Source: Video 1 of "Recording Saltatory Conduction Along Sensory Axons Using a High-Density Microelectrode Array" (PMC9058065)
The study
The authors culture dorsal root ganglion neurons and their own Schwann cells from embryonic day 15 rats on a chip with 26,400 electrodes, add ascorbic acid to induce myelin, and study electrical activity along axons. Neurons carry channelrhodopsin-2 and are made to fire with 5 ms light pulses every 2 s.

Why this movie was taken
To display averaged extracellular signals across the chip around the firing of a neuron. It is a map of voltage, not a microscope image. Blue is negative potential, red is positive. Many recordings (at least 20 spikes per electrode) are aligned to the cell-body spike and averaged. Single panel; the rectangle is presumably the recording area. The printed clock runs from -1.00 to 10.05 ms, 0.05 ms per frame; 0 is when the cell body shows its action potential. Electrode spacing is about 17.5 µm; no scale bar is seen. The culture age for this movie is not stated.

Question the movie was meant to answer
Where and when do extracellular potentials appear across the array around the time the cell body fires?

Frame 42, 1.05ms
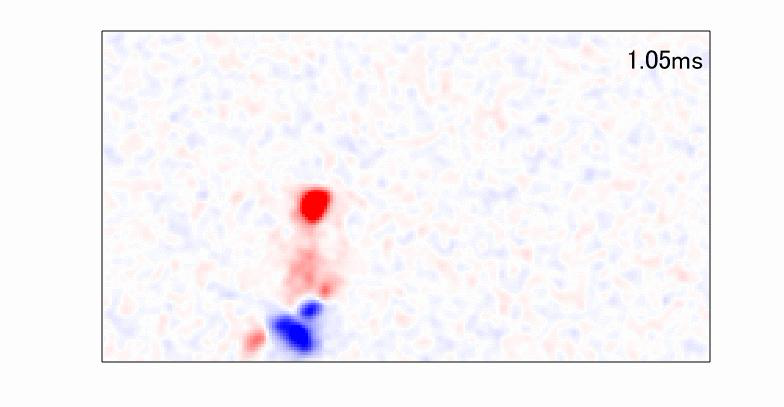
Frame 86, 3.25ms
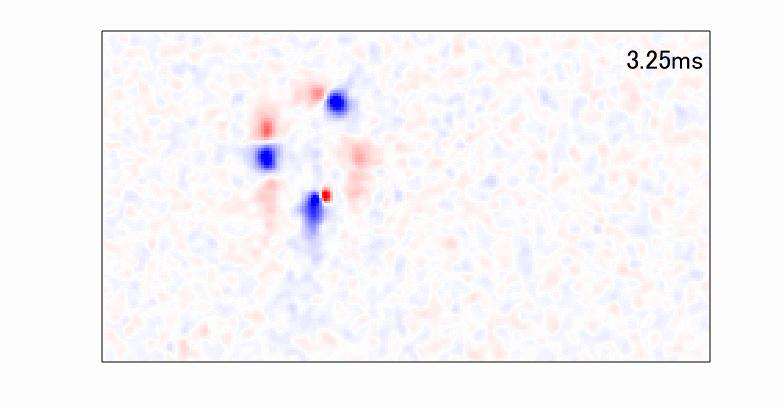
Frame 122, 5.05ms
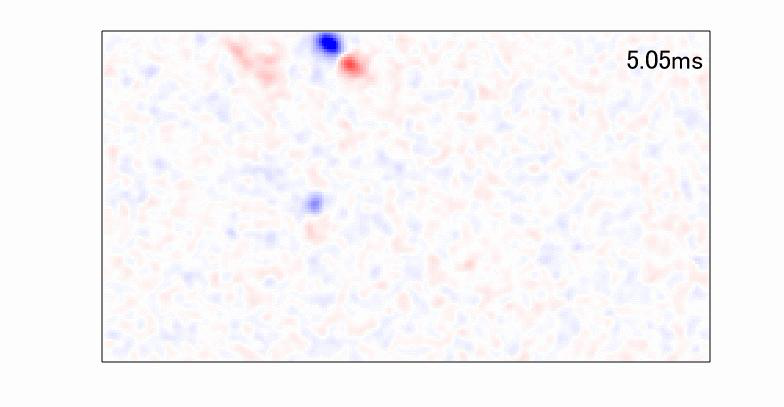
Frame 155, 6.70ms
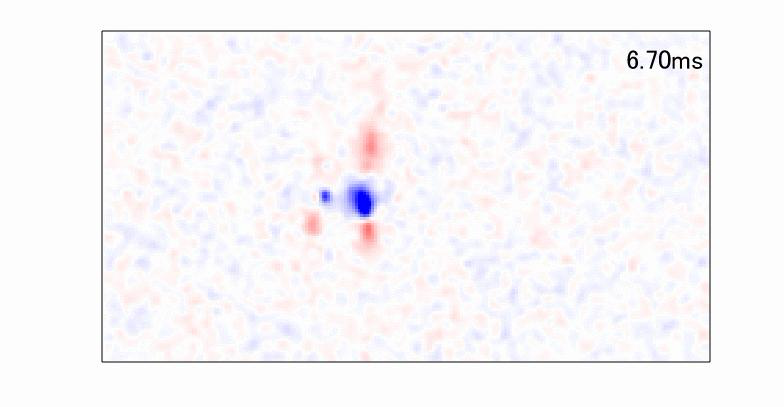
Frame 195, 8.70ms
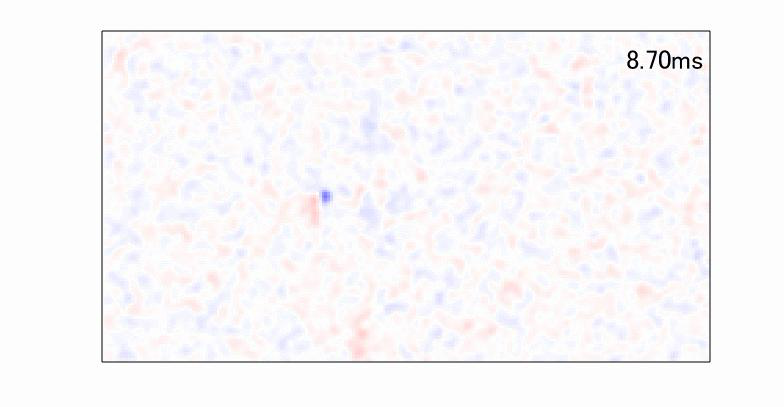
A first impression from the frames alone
One neuron's spike crosses almost the same spot twice, in opposite directions, about 4 ms apart. Frames: the ascending branch is at this place near 2.15 to 2.45 ms, and the returning spike comes back through nearly the same place near 6.55 to 6.7 ms, within a few electrodes. My notes did not connect them. The paths separate by very roughly 0.2 mm above and 0.1 to 0.2 mm below, and the returning spike does not re-enter the stem, so two axon segments sharing a short bundle are likely. Inference: the neuron may fasciculate with itself in antiparallel. Re-excitation of the same axon is less likely, but 4 ms could exceed its refractory period, so it deserves exclusion.

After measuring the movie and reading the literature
One neuron's impulse passes one spot twice
In the one sensory neuron shown, the impulse goes up one stretch of axon and about 4 ms later another impulse comes down a second stretch within one or two electrodes of the first, so this cell probably has two of its own axon segments side by side conducting in opposite directions, though contact between them was not seen.

The double passage is real, in the one neuron available. A spike climbs right of the soma through (356,207) at 2.15 ms and (355,148) at 2.80 ms. A second enters at the top edge at 4.85 ms, descends through (372,148) at 6.25 ms and (360,195) at 6.65 ms, and leaves at the bottom. Single pixels carry both spikes. Measured from unsaturated flanks, track centres approach from 159 um to 15-26 um over about 100 um, then part; the delay is 3.8-4.3 ms. Video 2 agrees but is the same neuron (188 of 207 peaks match), not a replicate. The tracks do not cross: the descending one stays on the right.

Three things are untested: contact, the off-array turn, and any second neuron. With that said, two segments of one cell fit best. At 27 of 27 first-path points over 100 um from the second path, no full spike returns during the second passage (median -21 against -245). At 49 of 49 second-path points the converse holds. Against perfect silence, 8 and 6 of these points exceed the background 5% level, the worst at -66; they coincide with the neighbouring wave and probably reflect field spread. Reversal in the same axon is therefore unlikely. The second spike is no broader than the first (0.203 against 0.218 ms), and 0.05 ms of added jitter would have shown, which disfavours a loosely recruited second cell. A rigidly coupled one is not excluded. A branch leaves the top 216 um and 0.25 ms before the re-entry; this needs at least 0.86 m/s, slightly above speeds measured on the array. Which branch returns is unknown.

"Fasciculates with itself" goes beyond the data. Profiles are about 125 um wide, so segments 15-26 um apart may touch or be neighbours. The later stain shows a strand beside a column of cell bodies, but with a seam and admitted offsets of tens of micrometres. Enlarged spikes in both passages suit a shared local environment without proving it.

The source plots the geometry in Figure 2C-D, Supplementary Figure 2A and Video 2, with no comment in the text read. The nearest other work treats crossing branches as a tracing nuisance and zippering of axons as ordinary. What is added is direction, delay and same-cell pairing in one neuron. In a culture where axons follow a few common bundles, that is a modest curiosity.

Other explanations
1. Same axon re-excited in reverse. For: 4 ms may exceed refractoriness; a few first-path points are slightly above background. Against: the second wave has its own path in and out; 27 of 27 off-stretch points lack a full second spike. About 2%.
2. Another neuron, light-driven or coupled. For: the turn is unseen; a rigidly coupled cell would look the same; the gap needs a slightly high speed. Against: second spike is narrower, not broader (0.203 v 0.218 ms), excess jitter of 0.05 ms would have shown; exit and re-entry agree in place and time; no soma-like source noticed on the late path. About 8-10%. A cut or fill is the missing test.
3. Separate processes that only look close (depth, or tens of micrometres apart). For: 125 um wide profiles, filtered maps, no depth. Against: centres converge to 15-26 um and authors' peaks agree. About 35-40%; it removes the shared bundle, not the double passage.
4. Display or averaging artefact. Against: unsaturated flanks, single-pixel traces, Video 2, Figure 2C-D, and Supplementary Figure 2A, where both tracks emerge as more spikes are averaged. About 1%.
5. Larger spikes there: local sealing, cell-body column or axon geometry; unresolved with two passages at one place.

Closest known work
Nearest: PMC9058065 (source, opened). Same data and geometry plotted (Figure 2D, Video 2). Left as new: direction, the about 4 ms delay and the same-cell pairing are stated, and same-axon reversal is tested.
PMC7612575 (opened at passages): branches of one neuron crossing is a known problem in HD-MEA axon tracing; overlapping ground-truth branches within 15 um are discarded. Differs: no antiparallel double passage in the passages read.
PMC10444024 (opened at passages): large HD-MEA arbor reconstructions; passages read mention overlap of different neurons only.
PMC6742744 (opened at passages): arbor mapping by peak delay; no such case in passages read.
PMC5478281 (opened at passages): axon shafts zipper together in culture, an ordinary mechanism for merging and parting; olfactory explants, no same-cell electrical identification.
PMC2959082 (self-avoidance review; search opening only, not opened).
Searches 20-23, 26-28, 33 found no report of antiparallel passage in one neuron's own bundle; they cover open titles and abstracts only.

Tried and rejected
Blob centroid at y=198 (gap 178 um) mixed the soma blob into the track and also inflated the first-passage speed for y=150-200 (1.02 m/s); discarded for the flank measure. First affine Video 1-2 match (rms 12.6 px, mis-scaled gap) replaced by the Video 2 electrode grid and a lagged scale-and-shift fit. The first silence test used only 5 + 4 hand-picked points; replaced by all 27 + 49 off-stretch points, which revealed small residuals. The first width test used saturated traces with coarse steps; replaced by flank traces with added-jitter controls. Ephaptic interaction cannot be tested with one delay and no single-passage control.

